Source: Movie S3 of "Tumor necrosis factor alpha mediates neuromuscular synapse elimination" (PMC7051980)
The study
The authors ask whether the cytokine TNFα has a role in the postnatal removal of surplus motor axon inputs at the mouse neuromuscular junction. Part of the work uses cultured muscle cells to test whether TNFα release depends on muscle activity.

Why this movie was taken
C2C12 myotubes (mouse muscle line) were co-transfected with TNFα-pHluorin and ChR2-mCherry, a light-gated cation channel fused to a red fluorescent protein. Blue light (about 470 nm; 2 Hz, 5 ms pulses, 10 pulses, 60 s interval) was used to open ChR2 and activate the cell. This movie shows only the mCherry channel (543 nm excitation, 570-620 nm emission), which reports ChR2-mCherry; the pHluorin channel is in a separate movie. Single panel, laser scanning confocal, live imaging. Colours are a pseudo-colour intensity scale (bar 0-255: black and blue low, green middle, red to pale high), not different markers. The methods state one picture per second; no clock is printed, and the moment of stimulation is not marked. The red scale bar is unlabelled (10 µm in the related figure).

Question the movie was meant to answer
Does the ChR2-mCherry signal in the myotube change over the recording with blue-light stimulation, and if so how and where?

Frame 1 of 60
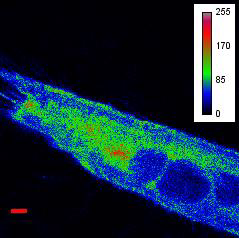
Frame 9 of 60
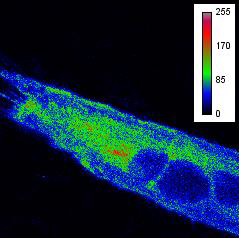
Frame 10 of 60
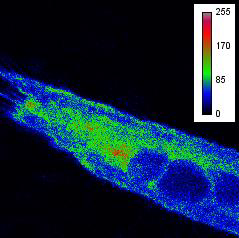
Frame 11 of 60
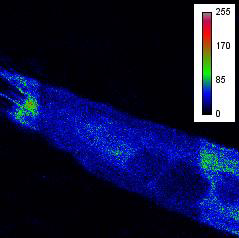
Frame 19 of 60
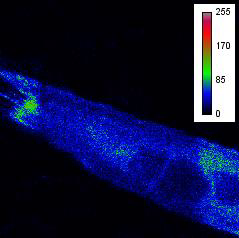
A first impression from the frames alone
ChR2-mCherry drops once within straight borders, the same footprint as the reported pHluorin rise. Frames: more than half of the mCherry signal disappears in one frame step. The borders cut across cytoplasm, surface and nuclei, and the cell outline stays in place. Inference: this is an illumination footprint and the mCherry is bleached; the channel is not lost or internalised. The earlier notes record TNFα-pHluorin brightening in the same zone at the same step. Losing an mCherry acceptor could brighten pHluorin, or bleached mCherry could form a green-emitting product, without any exocytosis. Local release driven by ChR2 remains possible. This matters because it affects how the release assay is read.

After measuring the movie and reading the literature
Green "release" signal mirrors light-bleached red tag
In 2 of 2 muscle cells shown in the movies, blue light bleached the red tag on the light-gated channel in one patch and the green signal (read as TNFα release in one cell and calcium in the other) rose in the same patch and largely in proportion to the red lost, so part of it may be an optical by-product, though the control that would prove this is not available.

The deciding control, ChR2-mCherry alone read in green, does not exist here, and one test I could run went mostly against an optical link. What follows concerns 2 cells.

The first reader's observation holds. In the ChR2-mCherry myotube the red signal falls from 68.8 to 28.7 between frames 10 and 11 and stays there, while unlit ends only fade. The borders are straight and vertical and cross surface, cytoplasm and nuclei without movement. This is bleaching by the blue stimulus, as the authors say; Fig. 1e draws the lit area.

The green channel mirrors it. In the same cell TNFα-pHluorin jumps from 11.9 to 27.9 at that step, only inside the footprint. Smoothed, mCherry loss explains 88% of the gain pattern; starting green 49%; a FRET-like product 49%. The rim, where the figure's arrows point to release, is not favoured. Release is not excluded, since ChR2 density should also set local activation and the section is thick.

The second cell carries GCaMP6f instead. Its step appears at once, stays flat for 25 frames and stops at a bleaching border that hardly moves; free calcium and a soluble sensor would be expected to spread and decay. Five of five small mCherry specks in the lit zone turn green as they bleach, while the one in the unlit zone does not. They may be blebs that carry GCaMP6f.

Several measurements oppose the optical reading. Slow red fading outside the lit zone yields 0-0.2 green per red lost, against 0.38-0.60 at the step. That counts against FRET dequenching, which should not care how mCherry is lost, and leaves a product that needs intense blue light. With display-plateau pixels included, the second cell is fitted better by starting green or the product than by red loss, and its unlit regions dim unexpectedly at the step. The paper reports no rise with RFP + TNFα-pHluorin and none of YFP with ChR2-mCherry. RFP is not ChR2-tethered mCherry, and bright YFP could hide a weak product, but I could read only the Fig. S2 legend.

I put a substantial optical share in these two cells at about 50%, and real release or calcium as the main cause at about 37%. The nearest opened paper, PMC1995760, already shows mCherry bleaching raising a fused donor and another protein turning green. KCl and nerve-stimulation data support activity-dependent TNFα independently, so the doubt touches these optical assays, not the paper's conclusion.

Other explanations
1. Real ChR2-driven TNFα-pHluorin surfacing (and real calcium in S2) explains most of the rise: about 37%. For: both published controls; KCl raises membrane TNFα; nerve stimulation without blue light raises pHluorin in vivo (text only); no green from slow fading in unlit flanks; activation should also follow ChR2 density. Against: no rim enrichment, though a 0.8 NA section includes top and bottom membrane; frozen border and greening specks in S1/S2.
2. FRET dequenching as main cause: about 6%, lowered after a check, since loss of acceptor by any light should brighten the donor. For: bleaching mCherry brightens a fused yellow donor, E=38%, about 1.6-fold, and the paper's mean rise is only about 1.33-fold. Against: product term fits S3/S4 poorly, although it fits all-pixel S1/S2 best; the 2.3-fold display rise is too large unless clipping inflates it; pHluorin should lie across the membrane from mCherry (inferred).
3. Light-induced brightening of pHluorin or GCaMP itself: about 7%. Against: RFP + pHluorin control; weak dependence on starting green in S3/S4.
4. ChR2 loss or internalisation: below 1%.
5. Drift, splice, channel copy, codec: below 2% for the main step. One oddity is unexplained: in S2 the unlit neighbour and fork dim at the step (3.2 to 1.3; 4.0 to 1.7), so green display values there are not fully trustworthy.

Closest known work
Nearest opened: PMC1995760 (in part). Same: bleaching mCherry raises the green/yellow channel through lost FRET; and an orange protein, mKO, converts to green under strong blue light. Differs: deliberate tandem fusions; mKO rather than mCherry; not a release assay. What is left as new: only the measured match between green gain and mCherry loss in this paper's two example cells, not a new mechanism.
PMC3586699 (in part): blue light for ChR2 photoactivates R-GECO1 and mimics calcium signals, exposed by no-retinal controls. Differs: the sensor, not the tag, is at fault.
PMC10102542 (in part): pHluorin with Chrimson, with no-retinal and fusion-mutant controls, signal declining after light.
PMC9395592 (in part): mCherry short isoform; nothing on bleaching to green in the passages read.
PMC6392149 (abstract only): photoconverted Hoechst gives false green signal.
Red-to-green conversion of some red proteins (Kremers 2009) is from memory; not found by search.

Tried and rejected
- Channel swap or duplicate frames: rejected, noise uncorrelated.
- Drift or focus: rejected. Channel misalignment: at most 0.4 px.
- Rim-localised gain as the Fig. 1e arrows suggest: not enriched.
- Slow fading as a second test of the optical link: mostly negative, which lowered FRET and the main claim.
- S1 bright pixels sit on a display plateau: including them lowers partial r from 0.74-0.81 to 0.38-0.41, and starting green or the product then fits better than loss. S1/S2 pixel fits are therefore weak evidence.
- S2 unlit regions dim at the step: unexplained.
- One script failed on formatting, rerun as a check.
- Limits: one cell per sensor, compressed display data, possible black-level clipping that could also hide small green gains in dim flanks.

